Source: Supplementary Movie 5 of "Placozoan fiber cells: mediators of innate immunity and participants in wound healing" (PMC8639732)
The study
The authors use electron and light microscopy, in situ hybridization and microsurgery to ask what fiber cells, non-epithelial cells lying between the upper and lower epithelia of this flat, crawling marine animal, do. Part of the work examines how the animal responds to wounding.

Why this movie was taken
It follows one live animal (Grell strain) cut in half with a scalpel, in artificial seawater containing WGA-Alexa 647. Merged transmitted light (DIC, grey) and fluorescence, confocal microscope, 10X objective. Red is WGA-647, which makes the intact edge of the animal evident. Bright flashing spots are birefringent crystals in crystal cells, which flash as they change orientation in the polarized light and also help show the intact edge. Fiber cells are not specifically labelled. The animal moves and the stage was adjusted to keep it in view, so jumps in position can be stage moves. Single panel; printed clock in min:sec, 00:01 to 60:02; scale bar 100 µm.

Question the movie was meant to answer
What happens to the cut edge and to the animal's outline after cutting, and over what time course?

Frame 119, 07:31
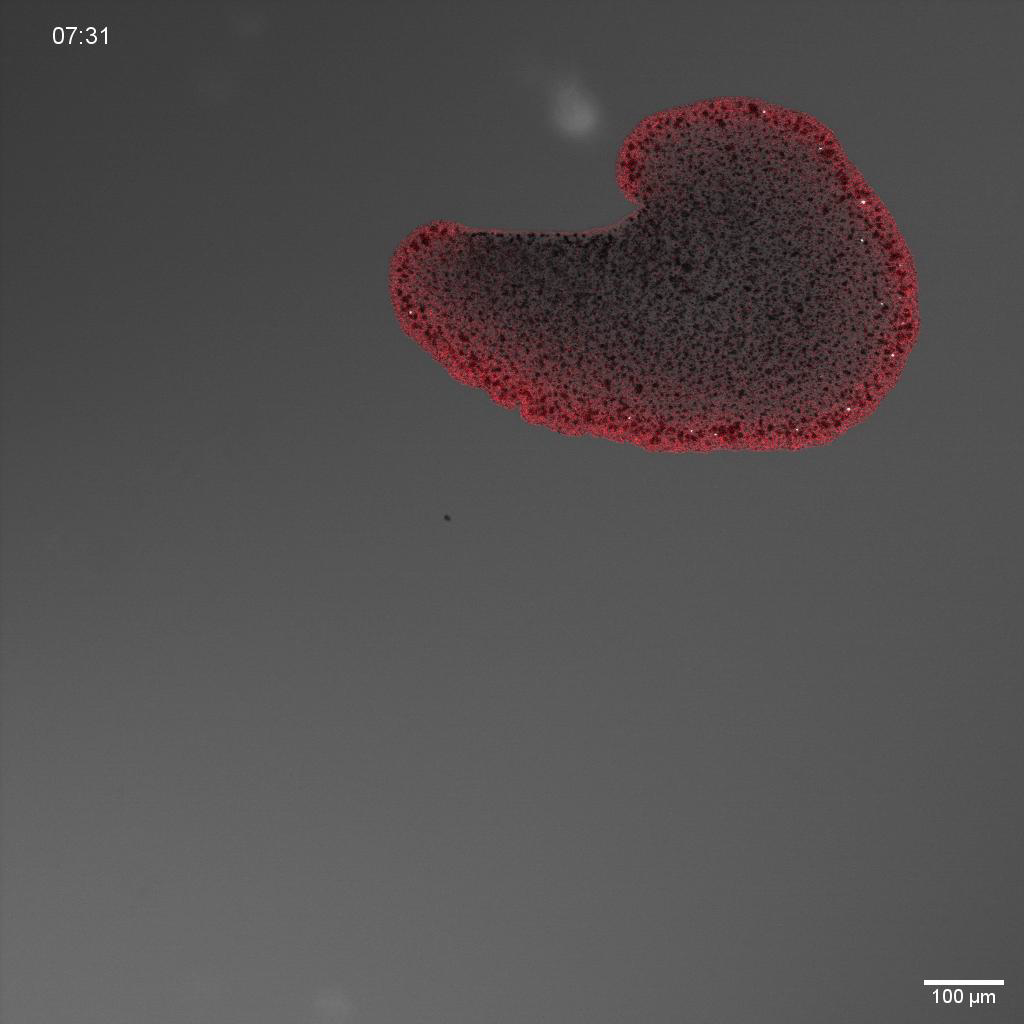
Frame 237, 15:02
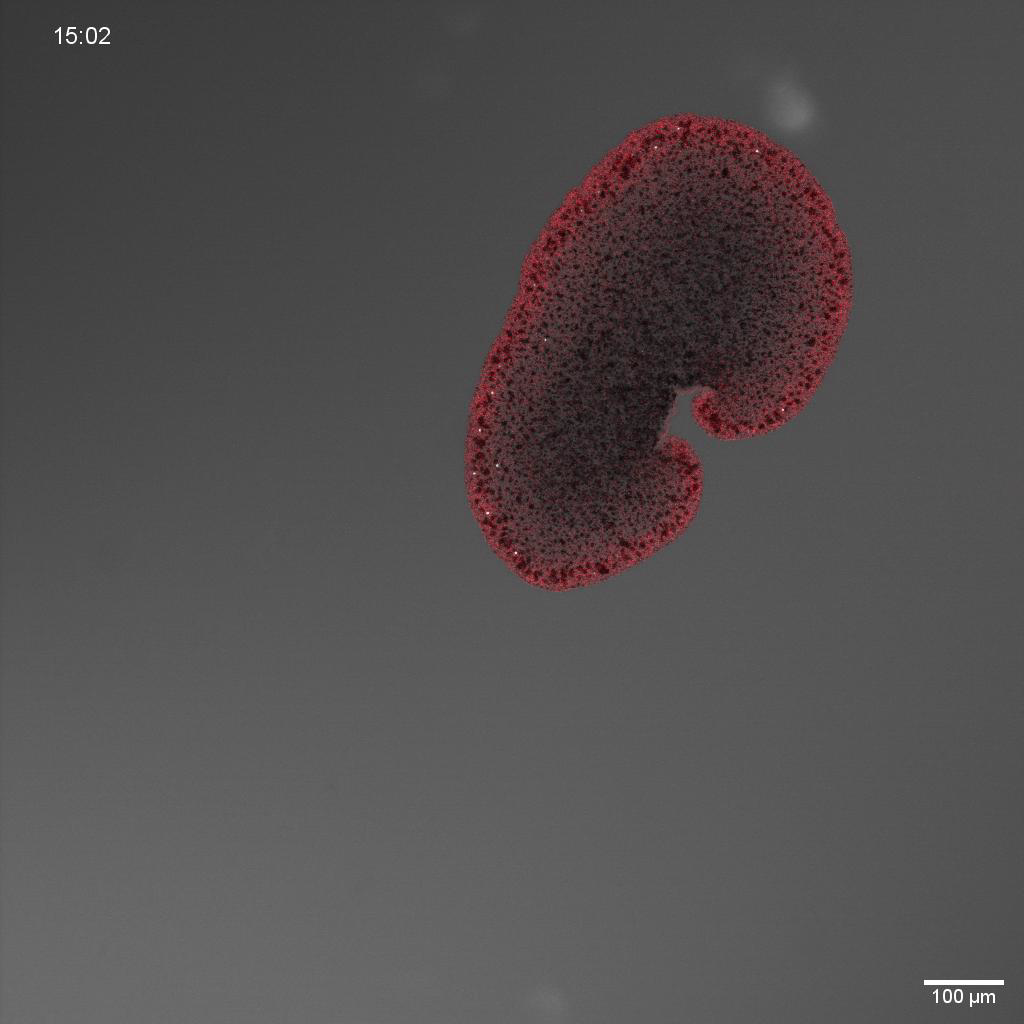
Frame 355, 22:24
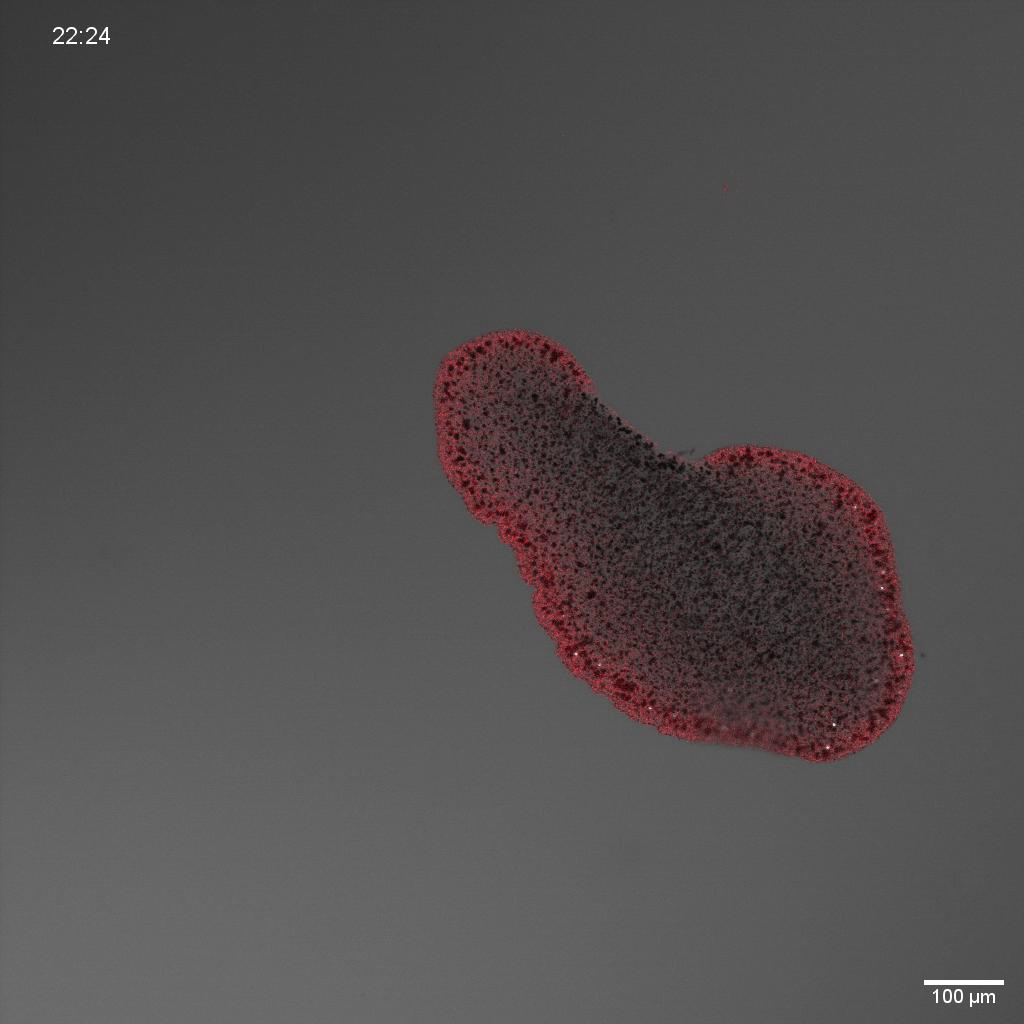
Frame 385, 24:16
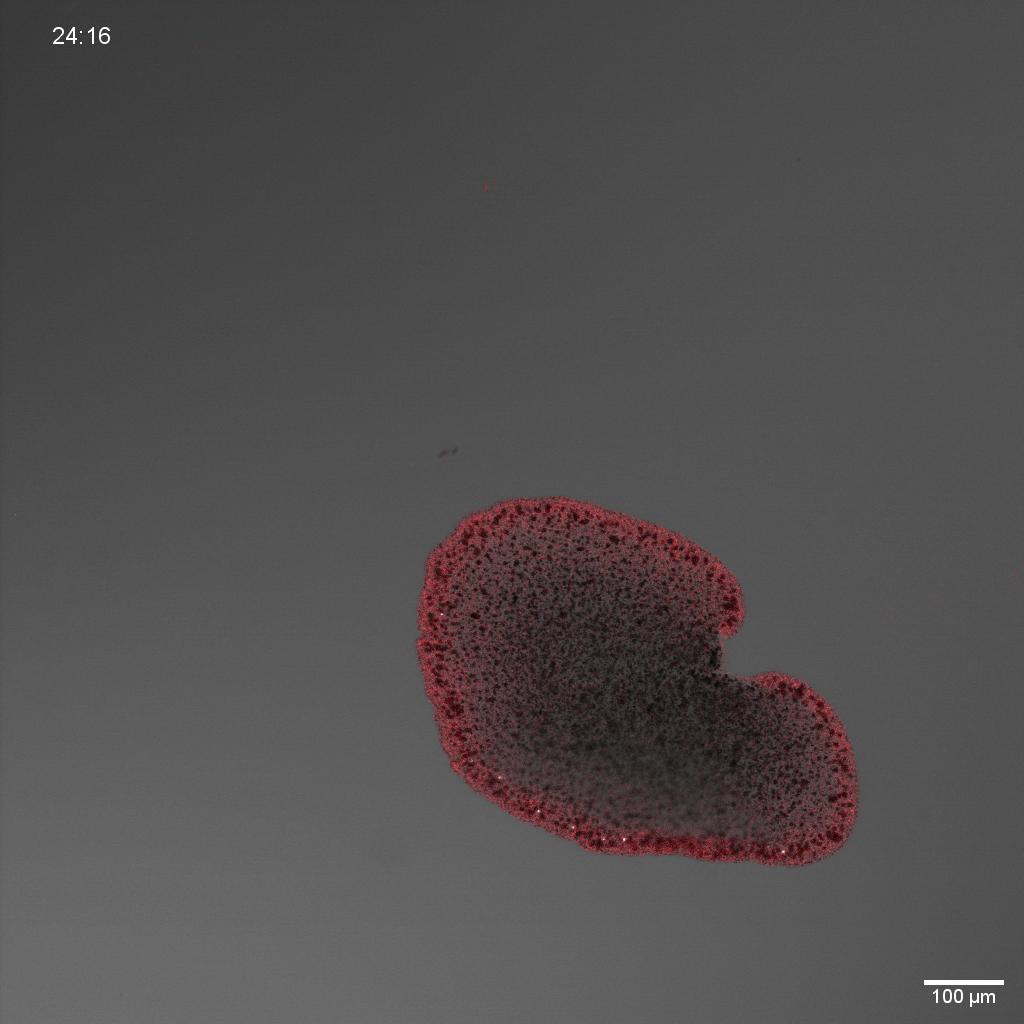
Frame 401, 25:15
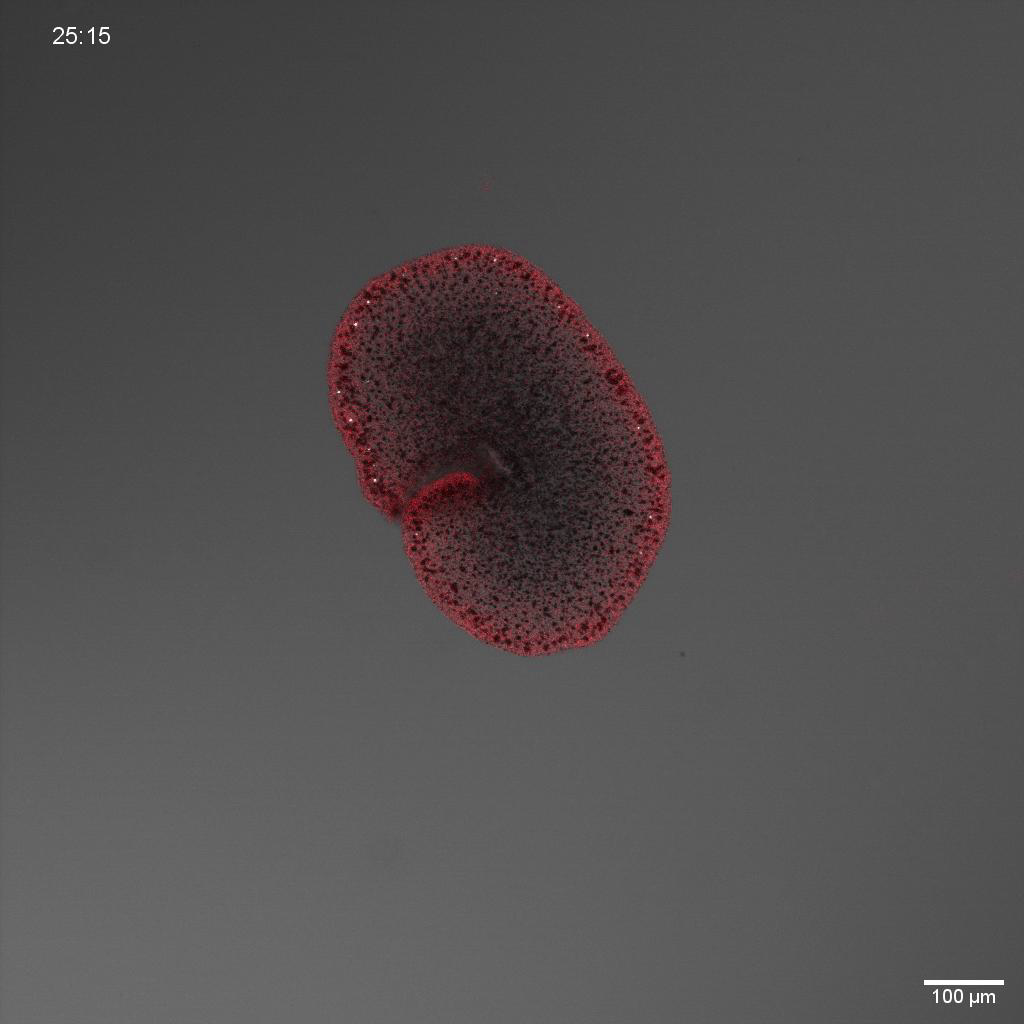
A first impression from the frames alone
The final notch may store excess native rim rather than mark an unfinished wound. Seen: as the cut margin disappears, the cleft becomes lined by native rim almost to its tip, and pleats appear elsewhere in the rim. My rough contact-sheet estimates suggest projected area and native-rim length do not change greatly between early whole-animal views and the end, and the rim seems somewhat longer than a circle of that area needs. Inference: once the margin has shrunk to a point, surplus rim must buckle, so an inward cleft can remain even after the cut edges join. Final rounding would then require rim shortening or tissue spreading, a different process from wound closure.

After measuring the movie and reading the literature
Closing notch holds about half the spare rim
In one flat placozoan cut in half, the surviving rim was already longer than a circle round the piece would need, and the last notch held about half of that slack; whether the notch is a true store of fixed-length rim is not settled, because deepening the notch took only a little length from the rest of the outline.

What could not be tested comes first. This is one animal; no landmark follows the same rim cells, rim curled out of the image plane is invisible, and the movie stops at 60 minutes. So the cause of the notch, and the final rounding, are open.

The geometry the first reader suspected is there. In the first 90 seconds the surviving rim was more than 5% longer than an equal-area circle in 9 of 9 measurable frames, with the cut side still bare. From 1:30 to 9 minutes this held in 27 of 33 frames, and in 2 the rim was shorter than the circle, so the early excess is not steady. After 30 minutes it held in 77 of 77. Area ended about 13% below the first frames. The notch makes up 56% of the late excess on average, and more than half of it in 52 of 77 frames; elongation makes up a third. Red rim lines the cleft almost to a pale tip in the eight frames enlarged.

Does the notch store a fixed length of rim? A rim longer than a circle proves little, since every non-circular outline has that. The useful test is exchange: at given area, a deeper notch should take length from the rest, one for one. Over 77 frames it took about a quarter (slope -0.26, 95% -0.55 to 0.00); in the last seven minutes almost none (-0.14, n=36). But a first sample of 19 frames at 30-53 minutes gave -0.83, close to full exchange. I traced 22 new frames there and got -0.19 (-0.81 to 0.22); all 41 together give -0.48. Strict conservation is disfavoured overall, but partial exchange is likely and full exchange is not excluded in that window.

Other pleats do not look like overflow: only 4 of 31 late frames had one deeper than 40 µm, and the deepest measured came at 1:42 with the wound wide open. Nor must surplus rim form a cleft; elongation could absorb it. The notch was present in all 77 late frames, and it exposed about 105 µm of bare edge again at 48 minutes. I infer, without direct evidence, that the drawn-in wound fixes the place and that posture and a deformable rim set the depth. Slack and wound remnant are not alternatives.

The paper already draws and describes the inward curl, reopenings and final notch. I read only the legend of Fig. S4 because its picture would not open. In cut Clytia jellyfish the residual circular canal is known to set the final perimeter. What is left is a rim budget for one placozoan: a modest measurement, not a mechanism.

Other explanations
Rival 1, fixed surplus rim stored in the notch (about 25%). For: the notch averages 56% of the excess and exceeds half in 52 of 77 frames; slope -0.83 in one 19-frame sample; a weak negative relation of notch length with the rest of the excess over 77 frames (rho -0.25, p=0.03); L/C of similar size at start and end. Against: the overall slopes above; L/C was already above 1.05 in 9 of 9 frames in the first 90 s, before the bare margin had shrunk away; few late pleats elsewhere (4 of 31). The wording that surplus rim must form a cleft is not required by geometry: an ellipse of aspect about 2.5 absorbs L/C 1.16. The proposed refutation, rim no longer than an equal-area circle, cannot fail for a closed non-circular outline; notch depth against total excess (rho 0.61, n=55) is partly built in because one contains the other, and after removing notch length it was rho -0.18, p=0.19.

Rival 2, incomplete closure alone (about 10%; compatible with the best explanation). For: pale tip, reopening at 48 min. Against: bare margin over 50 µm in only 1 of 55 traced late frames; the paper reports fusion.

Rival 3, tracing, overlap or out-of-plane curling (about 10%). Could make a fixed rim look variable, especially when the notch is shallow. Simulated in-plane tracing error of 40 µm does not bring -1 to the pooled value, but out-of-plane curl is untested.

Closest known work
PMC7524552 (opened, passages read), the nearest: cut Clytia jellyfish shrink the wounded edge by actomyosin remodeling, severed ends of the circular canal fuse, and the residual canal length sets the final perimeter. Same: surviving margin sets the outline. Differs: muscular medusa, about 24 h, circular shape largely restored, no notch budget. Left as new: the rim, area and notch accounting in one placozoan.

PMC8639732 (opened, source): wound length, reopenings, notch; no rim accounting found.
PMC8864292 (opened, passages): placozoans cut in two contract slightly, curl up and close the wound within minutes; no outline measurements in the passages read.
PMC10089153 (opened, passages): placozoan as an elastic active sheet; no wounding or rim length in the passages read.

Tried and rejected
Automatic outlines bridged closed slits; one version filled the background and gave invalid depths (discarded), so tips were hand-marked. Bare margin hidden in closed slits at 9-26 min is not subtracted in the hand table, so those frames are not used for rim length. Two late frames (479, 515) were dropped as clipped.

Results against a constant rim: L after 30 min fell 5.4 µm/min (p=0.006, n=31); early and mid open-wound L was lower than after 42 min (Mann-Whitney p=0.034, frame 27 left out of the early set); 1:30-9 min L/C varied from 0.86 to 1.28, so the early excess is not steady.
Results for a fixed store: slope -0.83 in the first 19 frames at 30-53 min (not repeated in 22 new ones), and the weak negative relation over 77 frames (rho -0.25, p=0.03).
My first version called conservation clearly failed from pooled data dominated by the last seven minutes; splitting by time showed that was too strong.

